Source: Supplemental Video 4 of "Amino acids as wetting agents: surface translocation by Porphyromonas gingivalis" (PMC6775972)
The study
The authors stab this anaerobe, usually regarded as non-motile, through soft (0.3%) agar in an anaerobic chamber slide and film how the cells behave, at 37 °C, where the agar meets the glass coverslip. They compare strains, mutants and other oral bacteria.

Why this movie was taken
It is part of the basic description of untreated strain 381, a fimbriated strain without a capsule (the strain is given in the linked figure, not in the movie legend). One panel, phase contrast, inverted microscope, grey scale, no fluorescent marker. The small round or short bodies are bacteria. Printed scale bar 10 µm; the label at lower right is the authors' name for the clip. Timing is uncertain: the printed clock (00:00:00:00 to 00:00:59:21) matches the playback length, so it is probably not real time. The legend gives a 15 ms interval, but the linked figure gives 25 h and the methods 5 min intervals for long recordings. The starting age of the culture is not stated.

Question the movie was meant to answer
What do the cells at the coverslip do over the recording, and does their number, arrangement or movement change?

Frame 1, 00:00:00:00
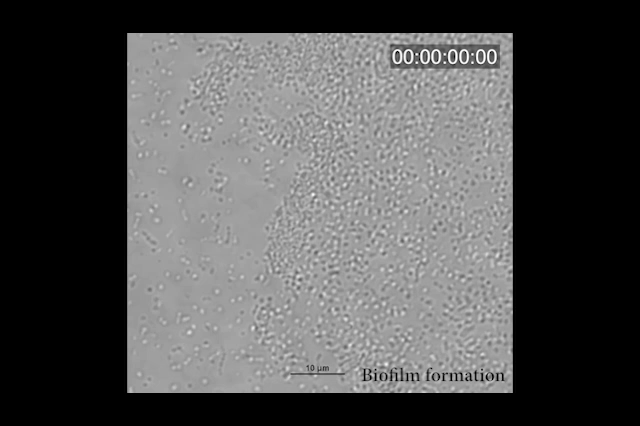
Porphyromonas gingivalis is a Gram-negative anaerobic coccobacillus of the gum pocket that lives on peptides, which its secreted gingipain proteases help release from host proteins. It has no flagella. Strain 381 carries long FimA and short Mfa1 fimbriae and has no capsule to mask its surface. In the related strain ATCC 33277, FimA was needed for initial attachment and self-aggregation, while reports disagree on whether Mfa1 promotes or restrains aggregation (PMC2697998). Soft agar against glass gives the cells a thin, moist, confined layer in which they could divide, stick, be carried by fluid or perhaps move over the surface. The recording asks which of these changes the population.

The population has already colonised the coverslip unevenly. Bodies about 1 µm across form a crowded community with a ragged, lobed margin, packed most tightly along parts of that edge and looser behind it, where cell-free gaps remain. Beyond the margin lie scattered single cells, pairs and a few short rows; the pairs may be recent divisions or adhering neighbours. Bright and dark cell centres probably reflect small differences in height or tilt, so some cells may sit slightly off the glass. This looks like an immature, incomplete layer, but one frame cannot show whether the margin is advancing, or whether the outlying cells migrated, were left by the stab or grew in place.

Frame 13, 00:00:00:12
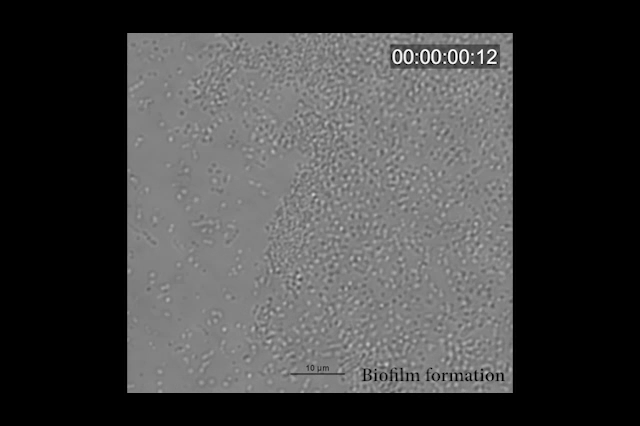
The community is behaving as two populations: cells packed along the margin hold their places, while many looser cells behind and beyond it are rearranged. The steep dense edge keeps its outline and some recognisable cells, so those bacteria are probably stuck to the glass or jammed against neighbours; fimbrial adhesion could contribute, but is not tested here. Behind them, cell-free gaps have changed shape and place and small groups occupy new positions. Beyond the edge, most scattered singles and pairs no longer match their earlier arrangement, although one short row stays put, and a loose cluster now sits where fewer cells lay.

The margin has not advanced and cell number has not clearly changed, so this is repositioning rather than obvious growth. Brownian motion, fluid drift, exchange with cells just off the glass or active surface movement could each cause it. The change falls within one sampling step of unknown real length, leaving paths and speeds unresolved.

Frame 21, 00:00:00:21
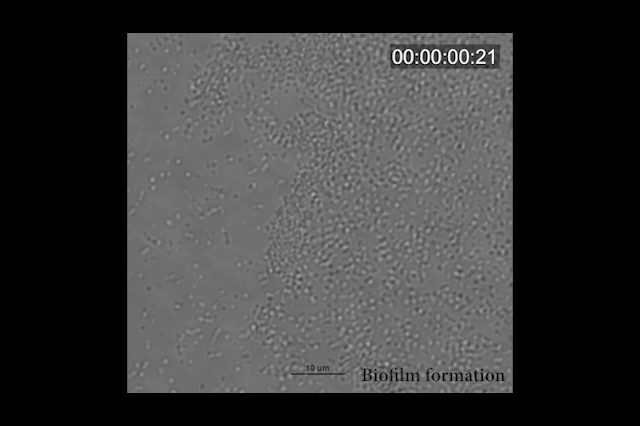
The loose cells keep changing places while the packed edge holds, so the split between a fixed and a mobile population persists through another step. Along the steep margin and the rim of the notch above it, the outline and several recognisable cells stay put, consistent with adhesion or crowding. Behind them, cells have regrouped around newly opened gaps. Beyond the edge, the loose cluster seen last time has dispersed and other short chains lie nearby, so that gathering was transient rather than a new microcolony taking hold.

The rearrangement occurs in a single jump between exposures. Diffusion would move a 1 µm cell only about 0.1-0.2 µm in 15 ms, too little to scramble neighbours this thoroughly, so the real interval is probably much longer. Given that, Brownian motion, drift or active movement all remain possible. The margin has not advanced and growth is not evident; locally thinner patches could reflect cells moving sideways or leaving the glass.

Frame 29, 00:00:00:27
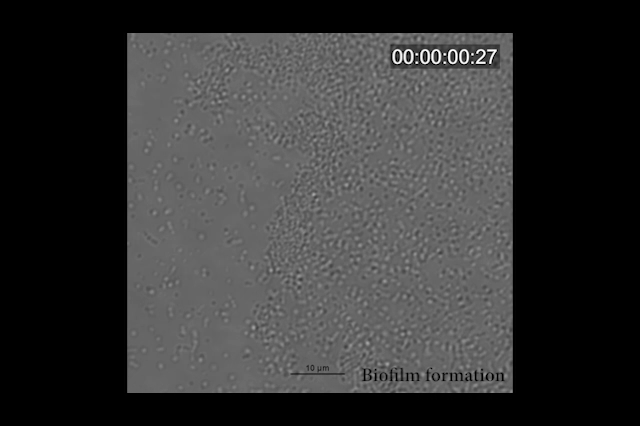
The attached cells remain a stable framework while loose cells exchange around them, now partly refilling spaces they had left. Several separate loose cells occupy the formerly clear notch, while the underside of the lobe above it has thinned. A short local transfer is possible, but no individual cell can be followed. Behind the edge, the ring-like group has broken up, and cells are spread more evenly through some former gaps while other gaps open.

The steep margin again keeps its outline and recognisable cells. One short row well beyond it has also held through successive steps, so crowding alone cannot explain immobility; those outlying cells probably adhere to the glass, perhaps through fimbriae. Because neighbours are scrambled rather than shifted together, uniform drift alone is a poor explanation. Brownian motion, local flow, exchange with cells off the glass and active movement remain possible. Without a clear rise in number or an advancing edge, this is still turnover rather than visible growth.

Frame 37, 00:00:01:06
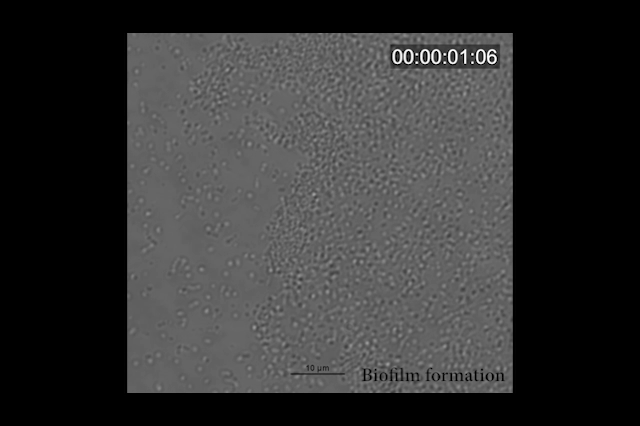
The loose cells have reshuffled again while the packed margin stays anchored, and the limits of that anchoring are clearer. Along the steep edge the outline and several individual bacteria persist, as do a few cells in the small lobe below it. The pair protruding at the foot of the steep edge is gone, and the lobe's interior is thinner. Cells at the periphery can therefore probably still detach or shift, whereas those wedged among neighbours stay.

The short row far beyond the margin bends at its outer end and has new cells lying against it, but its inner cells keep their places. It therefore still seems fixed to the glass at one or more points without help from crowding, perhaps through fimbriae, while its free end can move. Loose cells in the notch have regrouped beside the upper lobe, leaving its inner end clearer.

Behind the margin, cells fill one former gap while another opens nearby. Cell number has not clearly risen and the edge has not advanced, so turnover still outweighs any visible growth; what drives it remains unresolved.

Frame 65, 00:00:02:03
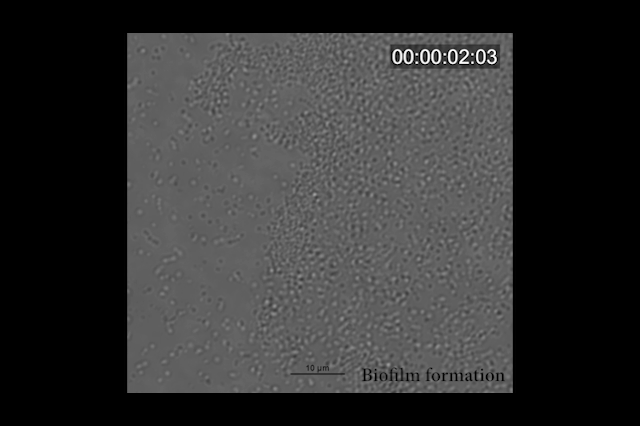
The anchored core persists while the community's exposed projections lose cells, extending the earlier sign that peripheral cells hold less securely. The steep edge keeps its outline, and a distinctive bright cell within it stays put through every rearrangement. The arm below the notch, however, has lost its outer tip to sparse singles, and the small lobe at the foot of the edge has lost its outermost cells. Cells there have fewer neighbours to wedge or bind them, so they probably detach or shift more easily.

Beyond the margin, short files of cells now lie in new places. A curved file that briefly appeared just outside the foot of the edge did not last, so most of these alignments look like passing contacts rather than founding microcolonies, although division could contribute some pairs. The outlying row is the exception: about 3 µm long, it lies at its old spot and is straight again, so a few isolated cells do hold the glass. Behind the edge, loose cells have spread into the broad gap.

The margin has receded locally rather than advanced, with no clear gain in cells. Redistribution or loss from the glass still outweighs visible growth, and its cause remains open.

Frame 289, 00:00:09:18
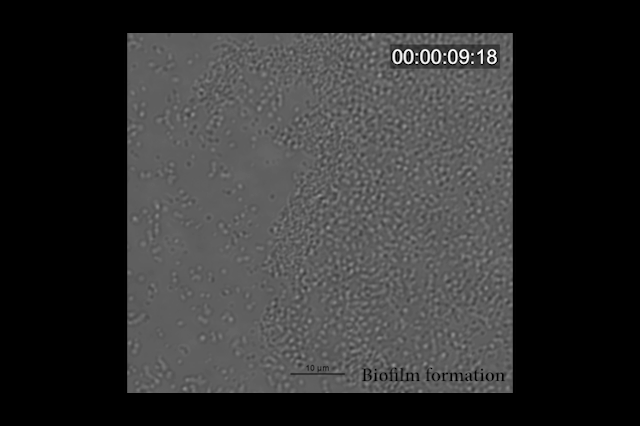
The community is now filling in behind its margin instead of spreading outward, the first sustained gain in cells at the glass. Gaps there kept opening and closing, but they became smaller and fewer, and bacteria now cover most of the interior fairly evenly. Division, arrival of cells from just off the glass and sideways movement could all contribute. If the clip spans 25 h, this interval is about 3 h, long enough for some *P. gingivalis* cells to divide, but no division can be followed here.

The packed edge stays in nearly the same place, so the gain has not pushed it forward. Its exposed parts are still remodelling: the arm below the notch is shorter, the upper lobe's lower end has loosened, and the lobe at the foot has refilled behind a new indentation. That refilling shows that loss of peripheral cells can be reversed. Most outlying cells keep regrouping without building a lasting layer, so retention is probably better among neighbours, perhaps through fimbrial contacts. The short outlying row, however, apparently stays at one spot through nearly the whole interval, bending and swinging to very different angles while other cells come and go around it. That is how cells tethered to the glass at one point would behave.

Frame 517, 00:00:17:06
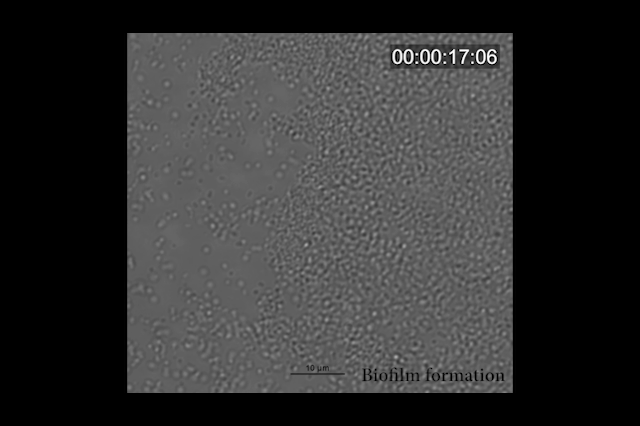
The community goes on thickening behind its margin and, near its foot, is beginning to gather cells outside it. Interior gaps still open and close, but fewer and smaller ones remain, so arrivals and any division now outpace losses there. Deep inside, cells still change neighbours at almost every exposure. Behind the steep edge, however, the band in which most cells keep their places from one exposure to the next has deepened from about 10 to 14 µm. More cells are therefore becoming held on the inner side of the margin, by the glass, by one another or by crowding.

The steep edge barely advances, which argues against growth pressure simply pushing the whole front outward. Instead, loose cells collected beyond the foot about halfway through this interval and have remained there as a sparse band joining the lobe. They could have spread from the lobe, settled from just off the glass or divided locally. Another loose group now touches the steep edge, but it appeared late and may not last, as earlier gatherings did not.

The notch has widened as the upper lobe lost cells, while its lower arm persists as a narrow spur. Gain and loss therefore remain local, probably set by how well neighbours hold newcomers.

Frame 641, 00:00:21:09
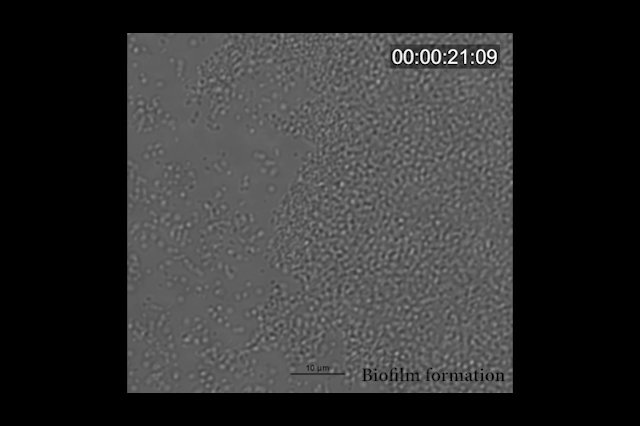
The community's interior is now close to fully occupied, so its earlier gain is slowing into turnover within a crowded layer. Small gaps still open and refill behind the margin, and neighbours still change, so these cells are packed but not cemented together. Cells added by any division may have little room left at the glass and could be moving just out of focus, but this view cannot show that.

The steep edge and its distinctive bright cell hold again. The group touching that edge has dispersed, while the lobe at the foot has filled its inner gap. The sparse band beyond that lobe spread, thinned and broke up, leaving a narrow tongue and new clearings; I was too quick to read it as a lasting addition.

The upper lobe has regained some cells. More loose cells also lie opposite the steep edge late in the interval, in shifting clusters, perhaps arriving from the layer or from above. Lasting retention remains mostly behind the margin.

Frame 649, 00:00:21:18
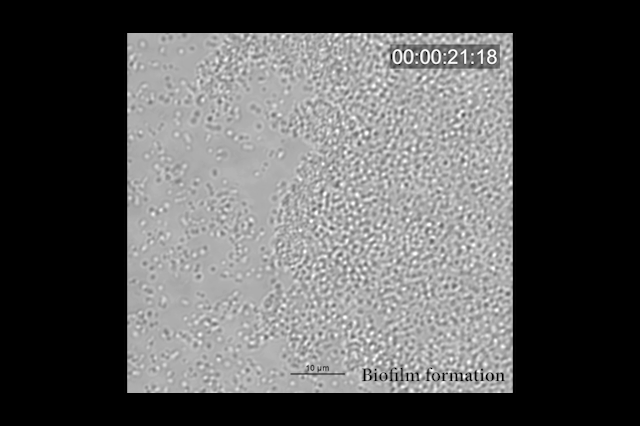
The community keeps its overall form, but this jump is unlike all earlier ones because the anchored edge changes too. The cells along the steep margin, which had kept a recognisable pattern through every previous step, no longer match it, and the distinctive bright cell is lost. Every area brightens together, empty glass included, as at the opening exposure, and loose cells beyond the margin turn from mostly bright-centred to a mixture of bright and dark. The recording was probably paused or restarted at a slightly different focus, so unrecorded time may lie behind the jump. Attached cells need not have moved suddenly.

The crowded interior remains nearly full, but its cells no longer match their earlier neighbours, in keeping with continued turnover. The upper part of the steep margin now bulges outward by 1–2 µm. Cells may have joined from the loose population or been nudged out by neighbours; one step cannot show whether they will stay.

Beyond the margin, loose cells have regrouped opposite the steep edge around a new clearing, and the foot lobe's narrow tongue has given way to a broader scatter. Whether more cells are present there is uncertain.

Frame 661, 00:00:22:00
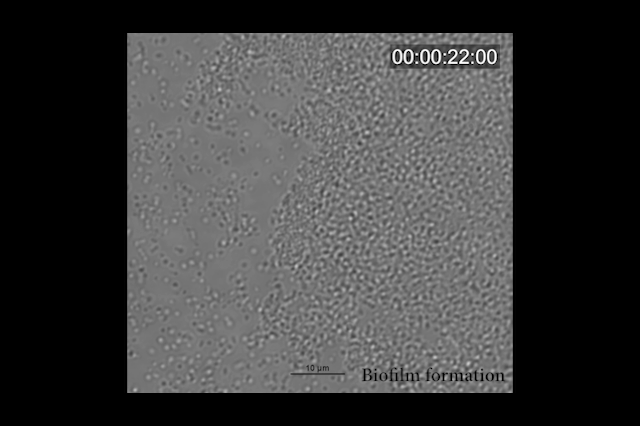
The packed community is holding its loosely attached cells only briefly, as the newest additions along its margin fail to last through the next step. The bulge on the upper steep edge has mostly gone, so those cells were not firmly retained, while the dense edge beneath keeps its outline. At the foot, the broad scatter has thinned and largely separated from the lobe, whose own cells stay crowded. The group opposite the steep edge has shrunk to a smaller cluster as its clearing widened, and loose cells now extend the upper lobe outward. Cells may have moved sideways or left the glass.

Behind the margin, the layer stays nearly full, with small openings and changed neighbours, so turnover continues without visible net growth. It all happened in one jump, leaving paths unresolved.

The edge has kept the new cell pattern it showed after the previous jump, so its cells are as firmly held as before. Brightness is falling back, as it did after the opening exposure. Both fit a restarted or refocused recording, rather than attached cells suddenly working loose.

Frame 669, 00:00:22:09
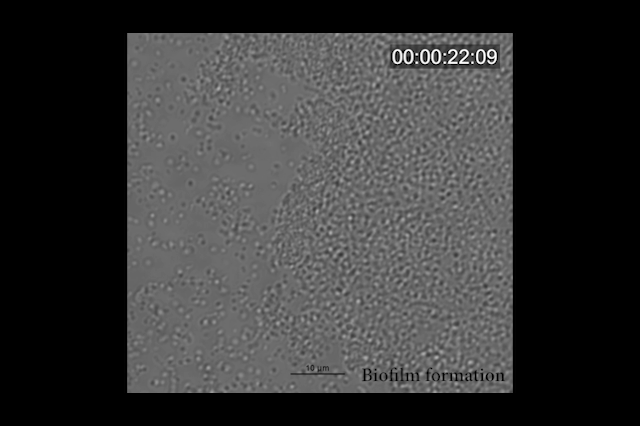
The community is turning over without visible net growth, and its hold on cells is patchy inside the layer as well as along the margin. Many interior neighbours have changed, but a bright cell well behind the steep edge and parts of a nearby cluster keep their places. I overstated the scrambling there: some crowded cells seem fixed to the glass or wedged while others move around them.

The steep edge and the spur keep their outlines, but the upper lobe's underside has lost cells, so the notch reaches further inward. A clearing has also opened inside the foot lobe while its outer rim persists. The group opposite the steep edge, shrinking last time, is fuller again, and a few loose cells lie between it and the edge. Farther out, a loose curved file has gathered; earlier files did not last.

These changes came in one jump, then the arrangement held, perhaps because an exposure was repeated. Sideways movement and exchange with cells off the glass remain possible.

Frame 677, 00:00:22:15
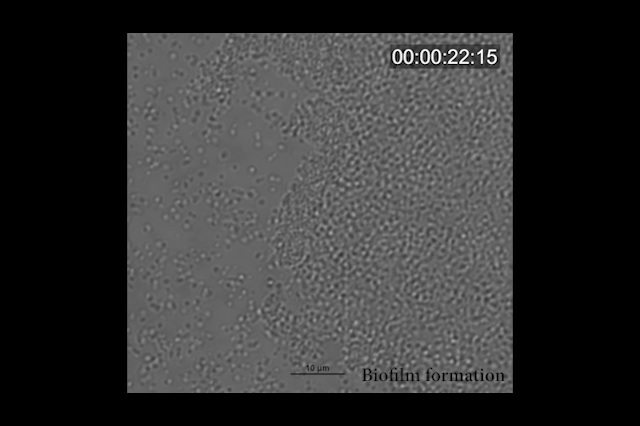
The packed community keeps exchanging cells inside a stable outline. Most interior neighbours have changed again, with a short grid of cells and a dark-centred cluster gone from deep in the layer, yet the area remains nearly full. The bright cell behind the steep edge no longer stands out where it did, so I read too much permanence into it: it may have moved, tilted or shifted slightly in height.

Anchoring is clearer at the margin, where the steep edge, the spur and the foot lobe's outer rim persist, as does a bright cell in the upper lobe. Opposite the steep edge, the compact loose group has spread into a sparser scatter, with more singles in the clearing above it. The curved file farther out has dissolved, so neither gathering was retained.

The arrangement held briefly, then changed in a single jump. Sideways movement and exchange with cells off the glass both remain possible; neither net growth nor an advancing front is evident.

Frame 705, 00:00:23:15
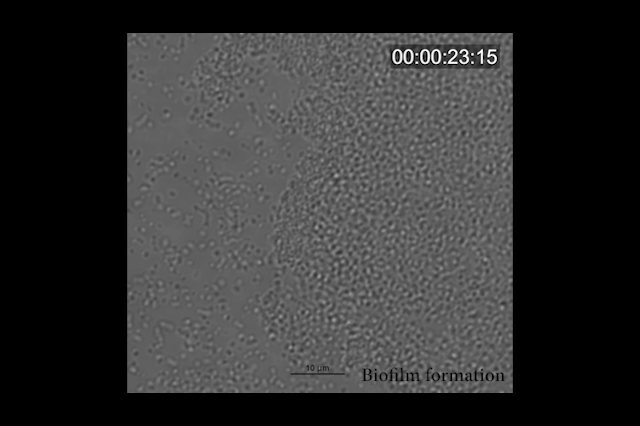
The community is repairing gaps near its margin while thinning slightly deeper in, so cells are being redistributed at a roughly constant total. Bacteria have refilled the clearing inside the foot lobe and narrowed the opening below it, as happened there earlier; the persistent outer rim may help retain arrivals. Deep behind the steep edge, a small, sparser patch has remained through the later steps beside a short curved row of cells. Some cells there may have moved sideways or slightly out of focus, or left the glass.

The steep edge holds without advancing, and the spur persists. A few cells briefly extended outward from the foot lobe, then were gone. The upper lobe's outer cells have regrouped, but its bright cell and a dark neighbour keep their places once a drift of the whole field by about 0.5 µm is allowed for. That lobe, too, contains attached cells among loose ones. Opposite the steep edge, loose cells form a broader band that is still separate from the margin. Changes still come in jumps between held arrangements, leaving the driving force unresolved.

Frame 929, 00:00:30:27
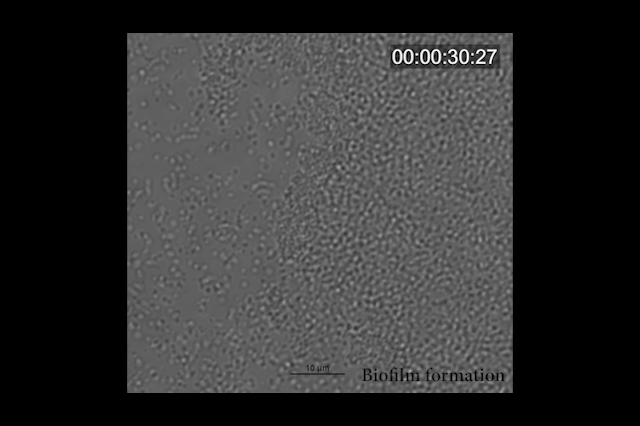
The community keeps nearly all the glass behind its margin occupied, and its gaps are temporary. The sparse patch deep behind the steep edge has filled with cells, so the thinning I described there was turnover, not the start of a loss. Other small openings appeared and closed while neighbours kept changing, so even this crowded layer stays fluid. Division, sideways movement and arrivals from just off the glass could each supply the cells that close gaps.

The steep edge still stands almost where it did halfway through the clip, so a full interior has not pushed this front outward. Any surplus may leave the glass or move just out of focus. At the foot, cells have filled much of the indentation next to the steep edge, and the lobe now reaches further outward. A similar extension came and went midway, so this one may not last. The upper lobe has narrowed and the spur has loosened. Beyond the margin, clusters still form and disperse without building a layer.

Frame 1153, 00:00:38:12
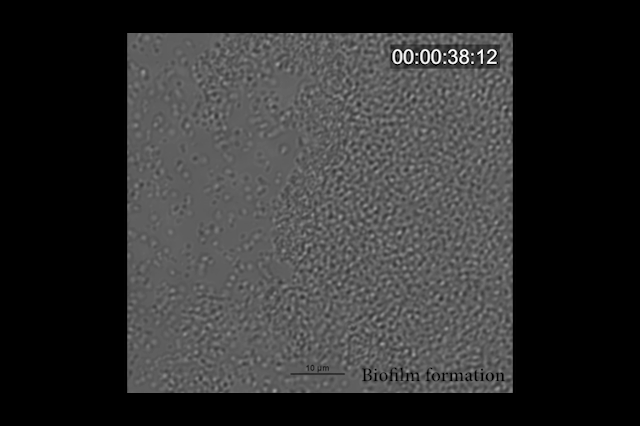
The community keeps its interior full while its outward growth is confined to the foot, where a loose population is building up beyond the margin. Cells gathered there from about midway through this interval and now form a broad, uneven band continuous with the foot lobe. The band has outlasted most earlier gatherings, but a similar one broke up before. Spread from the lobe, local division and settling from just off the glass could all feed it.

Retention stays patchy nearby: a clearing opened inside the foot lobe late on and then refilled, while the indentation beside the steep edge, which cells had filled, has reopened. The steep edge itself has moved by no more than about 1 µm. The spur below the notch has merged into a smoother margin, and the upper lobe has a fuller base.

Opposite the steep edge, cells largely cleared from a strip and then partly returned. Deep in the layer, neighbours still change but only small gaps appear, consistent with turnover near the capacity of the glass.

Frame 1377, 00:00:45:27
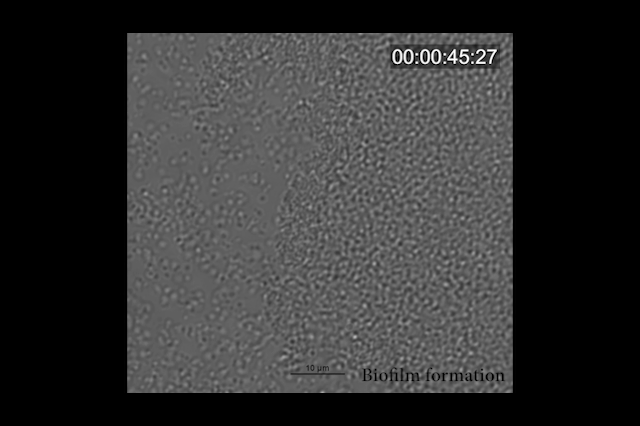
The community is consolidating at its foot: cells are now held in the lobe next to the steep edge, while the looser band beyond it has not lasted. Bacteria filled the indentation between lobe and edge by about midway through this interval and have stayed, so the two now form a nearly continuous, crowded margin. The outer band broke into shifting clusters and then a thinner scatter, so I gave its persistence too much weight. Contact with the packed layer probably helps retain newcomers.

The steep edge still holds within about 1 µm. Its rim keeps a finer texture than the interior, perhaps from tighter packing or slight overlap of cells. Above it, a small notch has reopened, and the upper lobe has loosened.

Deep inside, neighbours keep changing without lasting gaps; one bright cell held its place through part of the interval, then was gone. Late on, loose cells gathered opposite the steep edge, arriving from the side or from above, but such groups have seldom lasted.

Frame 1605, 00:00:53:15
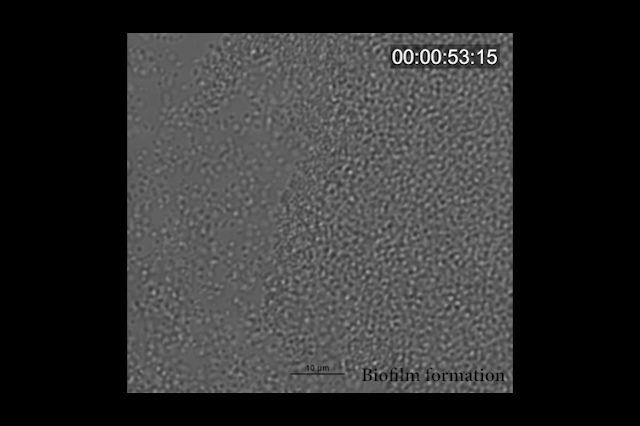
The community stays full behind its margin while the glass beyond it is filling, so the loose population is now the one gaining cells. Loose cells beyond the margin have increased by roughly a quarter over this interval. The group opposite the steep edge dispersed, briefly re-formed and spread again, and the scatter beyond the foot grew, then partly cleared near the lobe, but both areas end fuller than they began. Settling from just off the glass, division and cells leaving the crowded layer could each supply them.

Above the steep edge, where the front had been weakest, the notch opened wider through the first half of the interval. Loose cells then filled most of it late on, leaving a less distinct margin up toward the upper lobe. That lobe's outer cells now form a loose arm partly cut off by a clearing, so cells may have moved inward from it.

The steep edge barely moves again, and the filled indentation at its foot persists, supporting better retention beside packed neighbours. Deep in the layer, neighbours still change without lasting gaps. Individual cells are harder to separate there, perhaps through tighter packing or overlap, although a slight focus change could do the same.

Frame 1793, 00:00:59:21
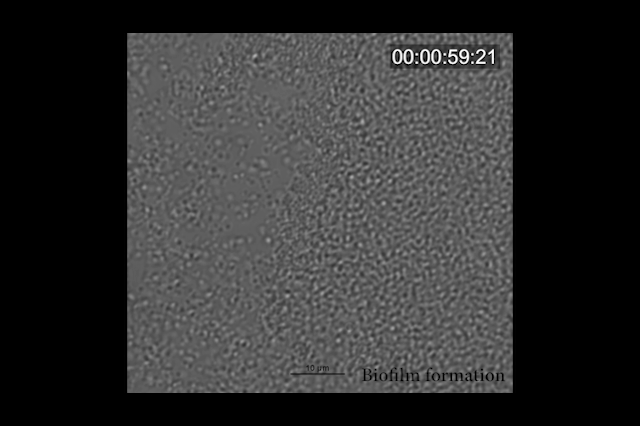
The community ends the recording as a full layer with a restless fringe: cells keep changing neighbours inside it, while its front gains no lasting ground above the steep edge. The notch there reopened early in this interval and stayed mostly open, so the refilling I described was another temporary gain. The steep edge still holds, as does the crowded margin joining it to the foot lobe. Outside, loose cells left a clearing beside the steep edge, and late on others closed much of the gap beyond the foot, too recently to count as retained.

Deep inside, cells now merge into short, winding chains of contrast, probably from tight packing or overlap, though defocus could contribute.

Over the whole clip, cells accumulated behind the margin first, by about a third, until the layer was nearly full. Later gains came mostly beyond it, where loose cells roughly doubled. The band of held cells behind the steep edge deepened from about 10 µm to 15–17 µm, so attachment or crowding spread inward. Contact with neighbours probably favours retention, perhaps through fimbriae. Division, settling and sideways movement could all have supplied cells; without traceable paths or a reliable clock, this movie alone cannot separate active motility from passive displacement.

